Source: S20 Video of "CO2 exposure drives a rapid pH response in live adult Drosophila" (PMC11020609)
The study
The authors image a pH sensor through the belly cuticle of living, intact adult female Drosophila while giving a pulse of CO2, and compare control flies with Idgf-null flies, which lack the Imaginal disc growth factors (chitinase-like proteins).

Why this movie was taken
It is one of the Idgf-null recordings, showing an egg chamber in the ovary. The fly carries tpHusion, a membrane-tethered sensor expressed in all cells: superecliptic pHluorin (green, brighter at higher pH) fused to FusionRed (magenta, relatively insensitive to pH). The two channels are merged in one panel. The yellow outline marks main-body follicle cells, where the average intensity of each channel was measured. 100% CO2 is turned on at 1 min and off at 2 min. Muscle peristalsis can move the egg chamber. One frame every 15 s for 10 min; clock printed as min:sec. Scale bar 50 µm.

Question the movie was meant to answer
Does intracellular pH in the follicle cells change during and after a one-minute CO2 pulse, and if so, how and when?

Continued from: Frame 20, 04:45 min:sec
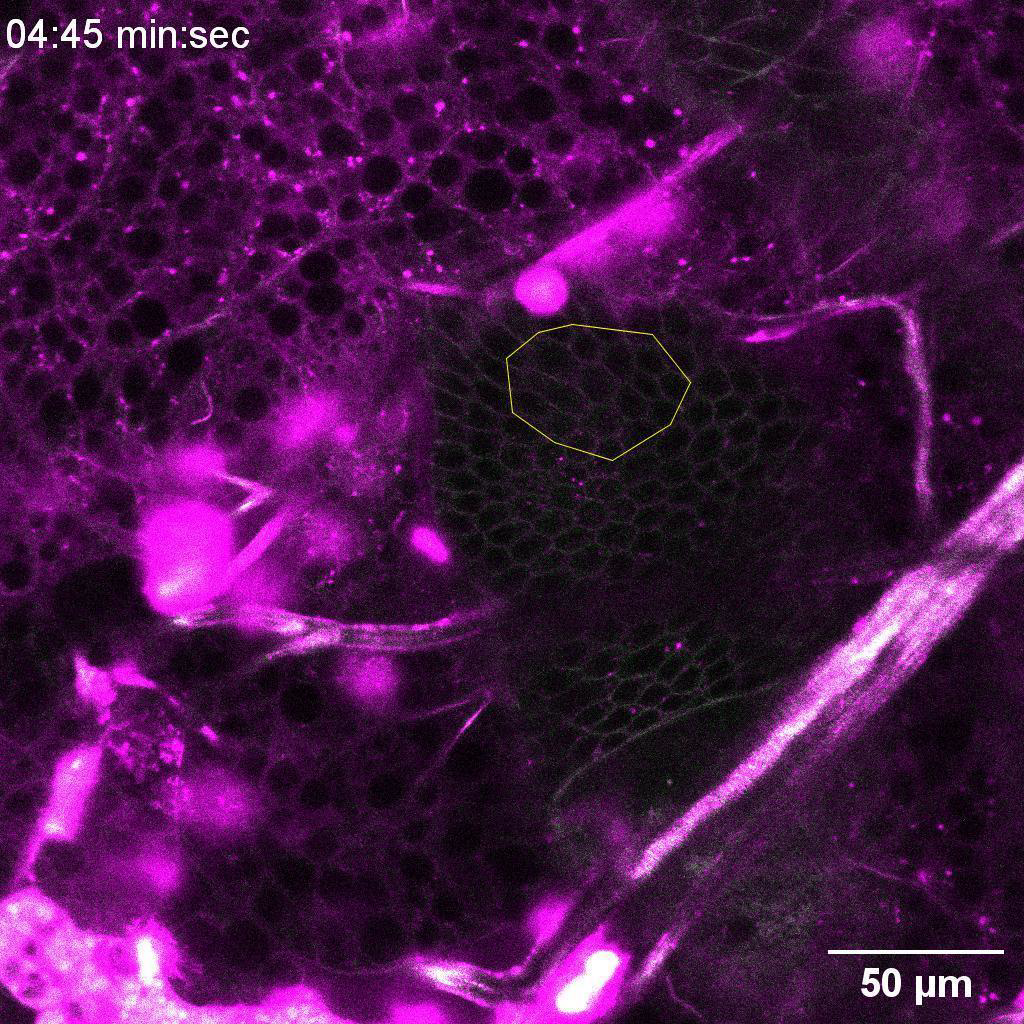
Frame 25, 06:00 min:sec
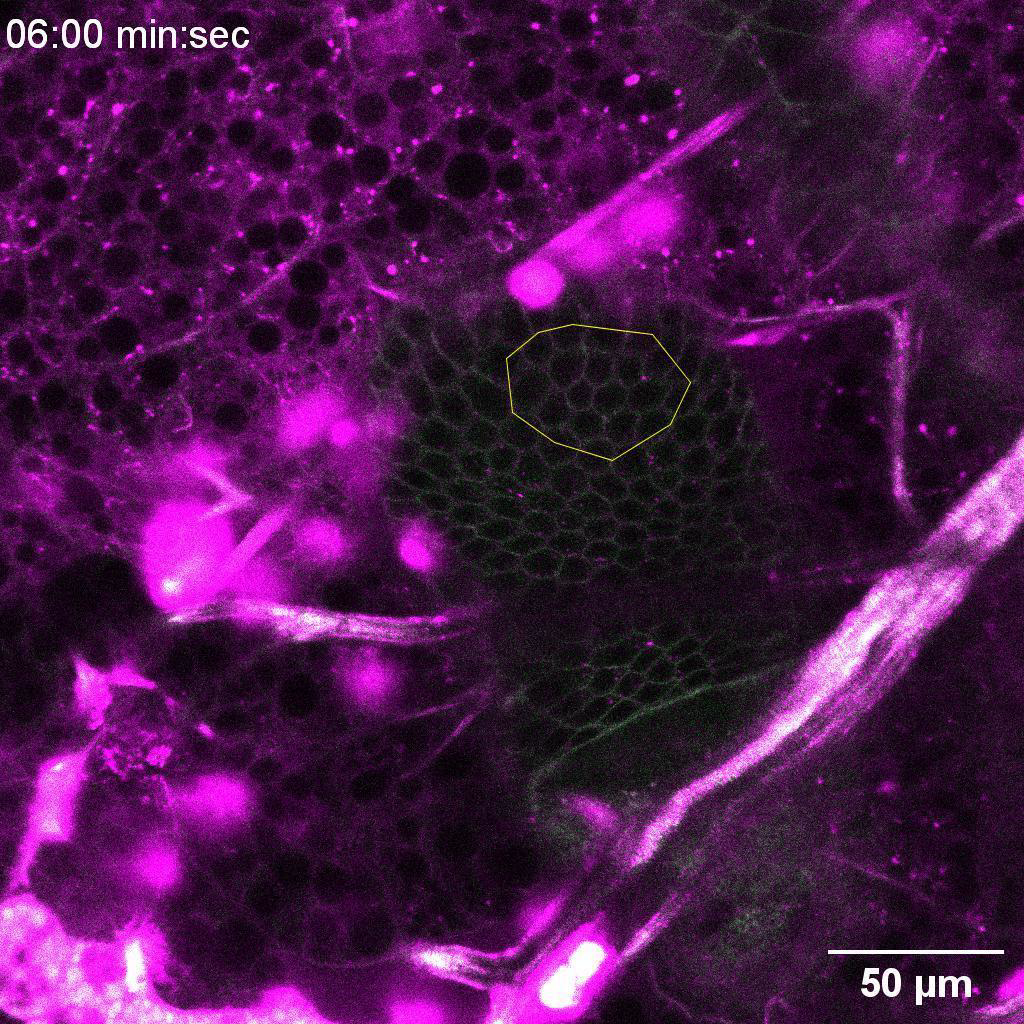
The follicle cells continue to regain pH gradually: four minutes after the CO2 was turned off, the pHluorin-to-FusionRed ratio in the outline has climbed to about 86% of baseline, so nearly four fifths of the drop has been reversed. The same gain appears across the mesh outside the outline. The epithelium also lies more squarely in the focal plane, so its brightening may be partly optical, but FusionRed hardly changes while pHluorin rises, which supports real recovery.

The nurse-cell border beyond the band strengthens too, clearly by 5:30 and most at 6:00, and patchy pHluorin signal across the muscle-like bundle from it becomes easier to see. Recovery shared by different cell types fits a common cause, probably CO2 washout, although each cell's acid export could still contribute.

A FusionRed-bright body beside the nurse-cell border, present on and off in changing outlines since 3:15, is round at 5:15 and reappears indistinctly by 6:00. It is probably a cell or tissue lobe moving through the focal plane; a haemocyte is possible, but its shape does not identify it. The chamber and fibres keep shifting modestly, consistent with continued muscle activity.

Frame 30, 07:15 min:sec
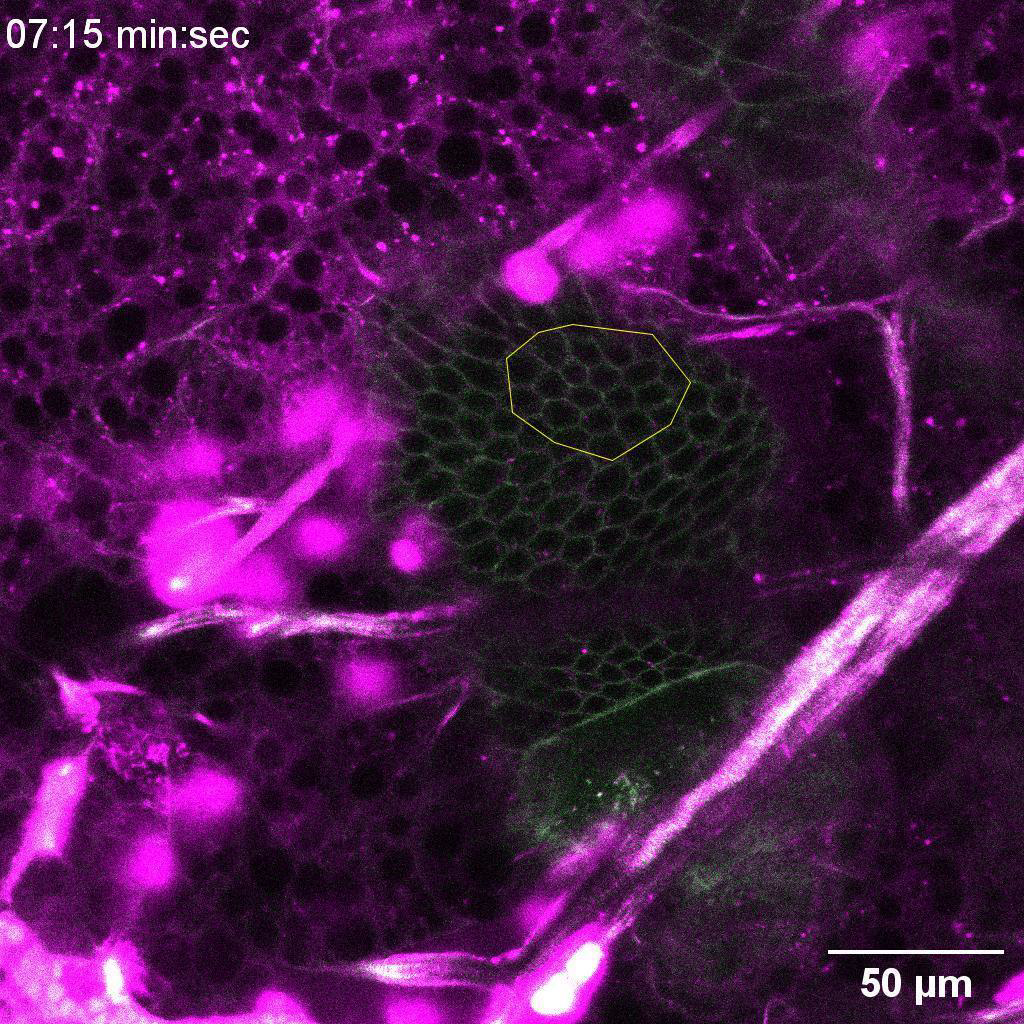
The follicle cells have regained their starting sensor balance. By 7:15, a little more than five minutes after the CO2 was turned off, the pHluorin-to-FusionRed ratio in the outline is back within its baseline range, and the wider mesh matches its own baseline almost exactly. As far as this uncalibrated merge can show, pH recovery is essentially complete, so buffering, CO2 washout and acid export together suffice without Idgfs.

The nurse-cell border beyond the band regains pHluorin signal conspicuously, and cells outside this egg chamber, past its far side, show clearer pHluorin-rich borders too. That breadth again favours a tissue-wide cause. Part of the germline gain is positional, however: fewer follicle cells are in view between band and border at 7:15, while more of the compartment beneath the border is exposed. A granular pHluorin patch there brightens and fades between frames, probably germline membranes crossing the focal plane rather than rapid pH swings.

Muscle-like fibres keep shifting and changing shape, and follicle cells at the chamber's edge look more stretched, probably through deformation or tilt caused by muscle contraction.

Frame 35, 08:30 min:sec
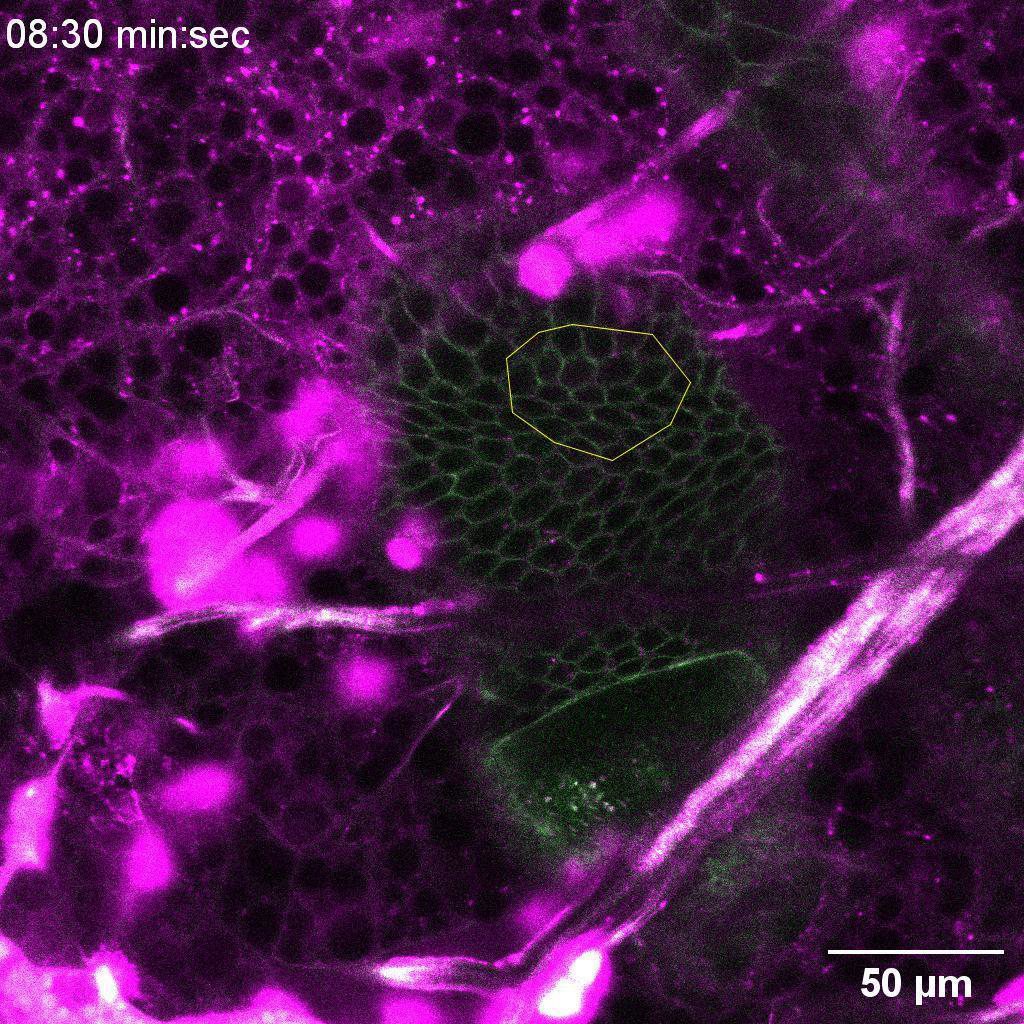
The follicle cells now sit at or slightly above their starting sensor balance, 6.5 min after the CO2 was turned off. The pHluorin-to-FusionRed ratio in the outline rises from 0.97 at 7:30 to 1.05 at 8:30, about a tenth above baseline, and the mesh outside the outline makes a similar gain. A small alkaline overshoot is possible if acid exporters switched on during the pulse keep working as CO2 leaves, but focus and the cells sampled have also changed, so a rise this small is not secure. The follicle cells and nurse-cell border beyond the band look pHluorin-rich too.

The granular pHluorin patch in the large compartment now persists from frame to frame, so it is a lasting structure, probably membrane-rich nurse-cell cytoplasm, and not just a passing focal glimpse.

The chamber shifts back and forth, and a fibre beside it kinks at 8:15 and straightens by 8:30, which supports active peristalsis. Follicle cells under the stationary outline look flatter by 8:30, probably through passive deformation or tilt, so the outline again samples a changing view of the epithelium.

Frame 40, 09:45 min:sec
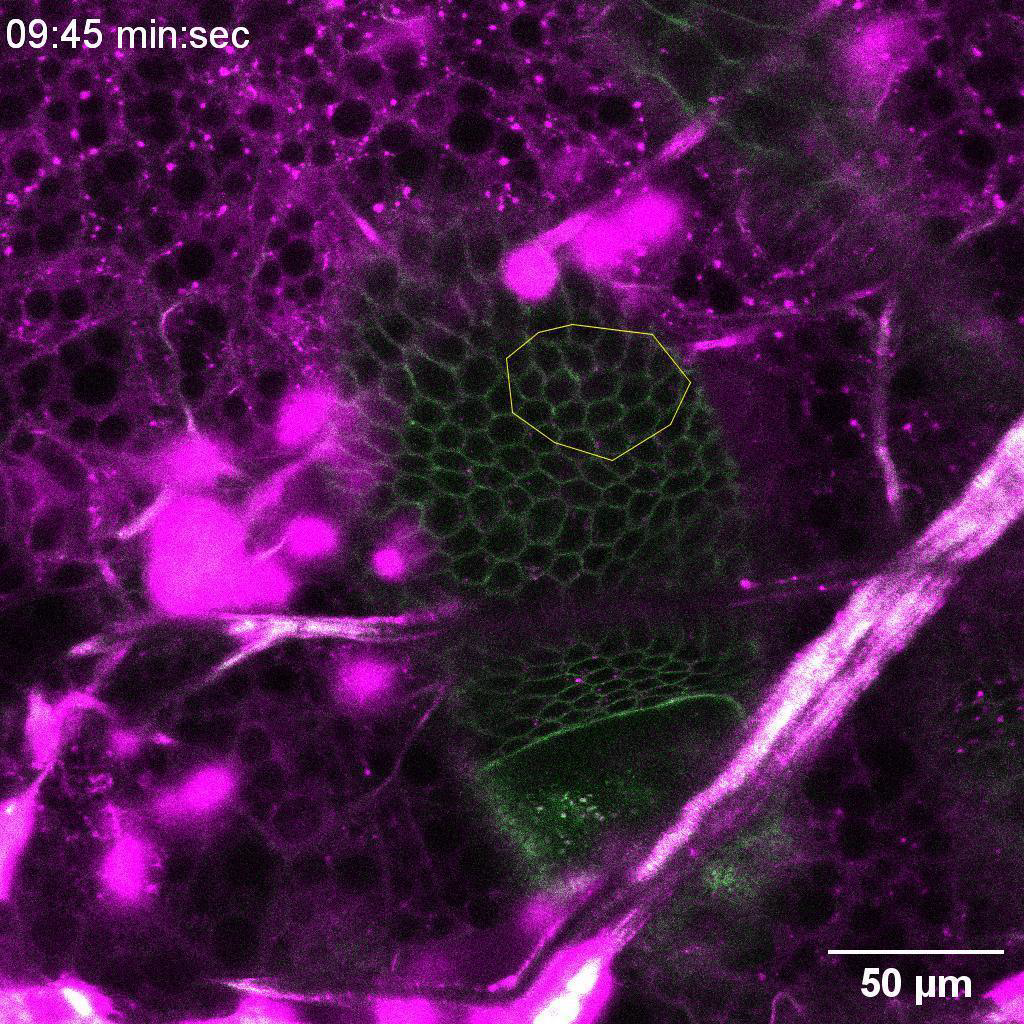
The follicle cells' recovery has levelled off: between 8:45 and 9:45 the pHluorin-to-FusionRed ratio in the outline holds near 1.07, slightly above its starting value, 7 min 45 s after CO2 was turned off. Both sensor channels are at or above their pre-CO2 brightness, so bleaching is not holding the signal down. The small excess over baseline may be a real alkaline overshoot or a better-focused view of different cells. The nurse-cell border and granular patch are pHluorin-rich. Overall, acidification took about a minute and recovery about five, and control flies show a similarly fast fall and a recovery over minutes, so this course does not depend on losing Idgfs.

The follicle cells flattened at 8:30 look rounder by 9:45, which supports passive, reversible deformation. At 9:15, follicle cells bordering the band on one side are drawn out and those on the other are squeezed, as if the sheet dips into a groove where the band presses on the chamber; by 9:45 more follicle rows show between band and nurse cell. Nearby muscle-like fibres shift too, exposing a forked strand at 9:45, consistent with continuing peristalsis.

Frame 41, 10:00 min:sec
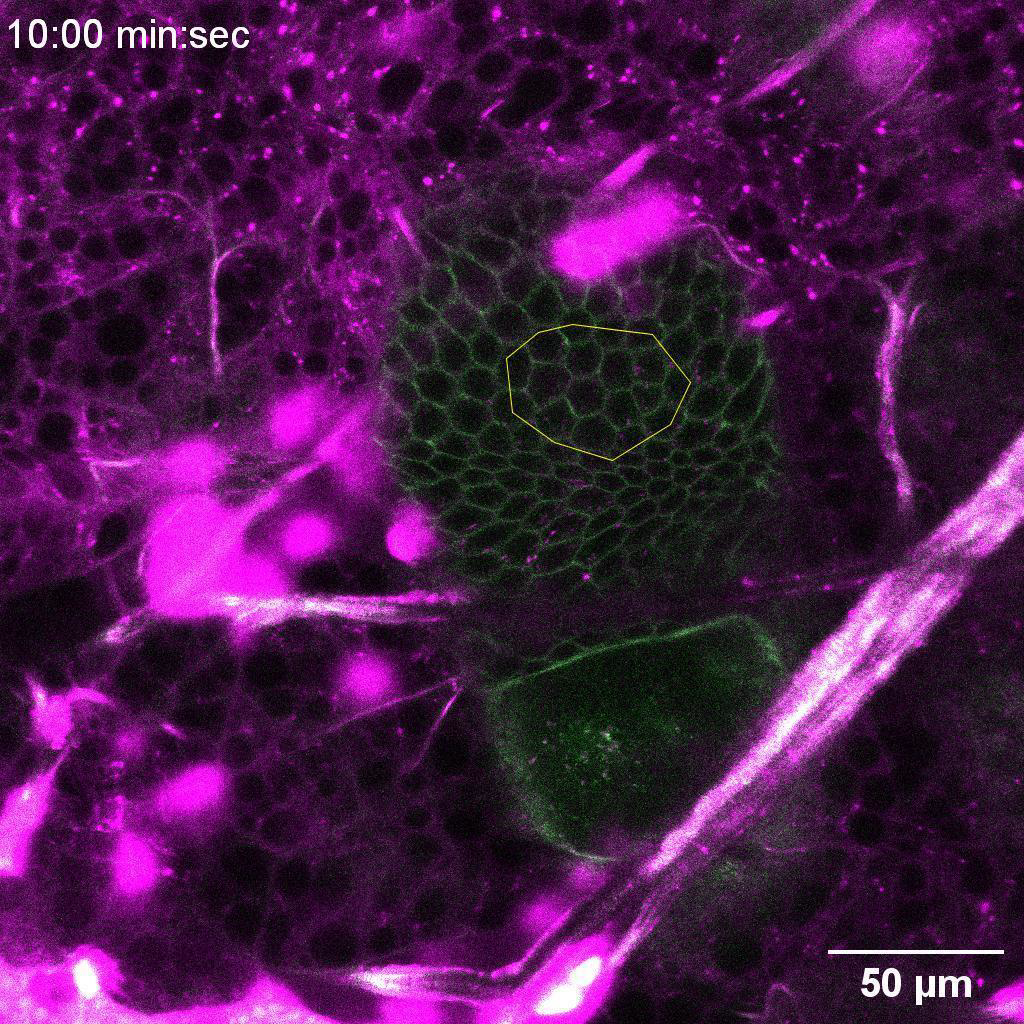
The follicle cells end the recording, eight minutes after the CO2 was turned off, with pHluorin as bright as or brighter than before the pulse. The pHluorin-to-FusionRed ratio in the outline is about 1.15, similar to the cells just below it, and so above baseline; pHluorin itself is unchanged from 9:45, and the last small step comes from lower FusionRed as the chamber slides and larger profiles fill the outline. It should not be read as a new alkaline shift.

The main visible change is mechanical. Follicle cells beside the band, rounded at 9:45, are now flattened into elongated profiles, while those farther away stay rounder, as expected if nearby muscle contraction squeezes or tilts the chamber. The germline end has moved too: the follicle rows between band and nurse cell have almost left view, and the pHluorin-rich border now curves around much of a large compartment, roughly 70 µm across. The granular patch lies inside it, supporting its identity as germline cytoplasm, probably of a nurse cell.

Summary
Follicle cells hold cytosolic pH steady by buffering and acid–base transport. CO2 crosses their membranes and hydrates to bicarbonate and protons, and tpHusion reports the acidification as pHluorin dimming relative to FusionRed. In this Idgf-null fly the pHluorin-to-FusionRed ratio in the outlined follicle cells averaged 0.93 (merged display values, uncalibrated) until CO2 came on at 1:00. It fell to 0.73 by 1:15, 0.55 by 1:30 and a minimum of 0.33 at 2:15, just after CO2 went off at 2:00. pHluorin fell by about two thirds, FusionRed by only about a tenth. The ratio turned upward by 2:30, regained half of its drop by about 4:30, was back at baseline by about 7:15 and settled slightly above it, near 1.07, from 8:45 to 9:45.

The outlined cells belong to an egg chamber whose nurse-cell end probably lies beyond a band-like strand crossing it. Its germline borders followed a similar course, which fits tissue-wide CO2 entry and washout, with acid export possibly helping. Probable muscle contractions repeatedly shifted and deformed the chamber, with a quieter spell around the pulse's end.

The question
Yes. Follicle-cell pH very probably falls during the pulse, visibly within 15 s, bottoms at about 2:00–2:15 and then rises for minutes, with sensor balance fully restored about five minutes after the gas is turned off. Near-constant FusionRed and the same shift across the epithelium and germline rule out movement alone. The drop in pH units is unknown because the merge is uncalibrated, and the small final excess could be overshoot or a change in the cells and depth sampled.

Two control recordings show the same pattern: the ratio falls to about 0.2–0.35 of baseline, regains half of the drop by about 4:00–5:00 and ends near baseline. Two other Idgf-null recordings recover sooner, with half regained by about 3:00. The acidification and its reversal therefore do not require the loss of Idgfs, and nothing here suggests that Idgfs are needed for recovery; these few recordings cannot test smaller differences.

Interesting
1. The nurse-cell border looked pHluorin-rich at 1:15, when the follicle mesh had already dimmed, but it started brighter. Its ratio had fallen by a similar fraction, and by 1:30 at least as far. In a control and another Idgf-null fly, nurse-cell borders also fell at least as fast. Germline is thus not visibly protected from CO2. Confidence is moderate, since the border moves; germline-only and follicle-only calibrated sensors would test it.

2. The large germline compartment contains grains carrying both markers, visible at 0:00, 7:15 and 10:00. Many FusionRed puncta in the follicle epithelium lack pHluorin. The grains may be non-acidic membranes and the puncta endolysosomes. I am confident of the contrast but not of the identities; organelle markers and neutralising lysosomes with bafilomycin would help.

3. Abrupt displacements gave way to slow drift from about 1:45 to 3:15, and larger movements then returned. Five other recordings, control and Idgf-null, also became stiller during or just after the pulse, which makes chance less likely and suggests that CO2 quiets the muscles. CO2 is reported to block glutamate receptors at fly neuromuscular junctions (PMC4609961), yet ovarian sheaths contract with their own myogenic rhythm (PMC1526757), so acidified muscle or quieted body-wall and gut muscle are alternatives. Faster imaging, nitrogen and air pulses, and muscle calcium imaging could separate these.

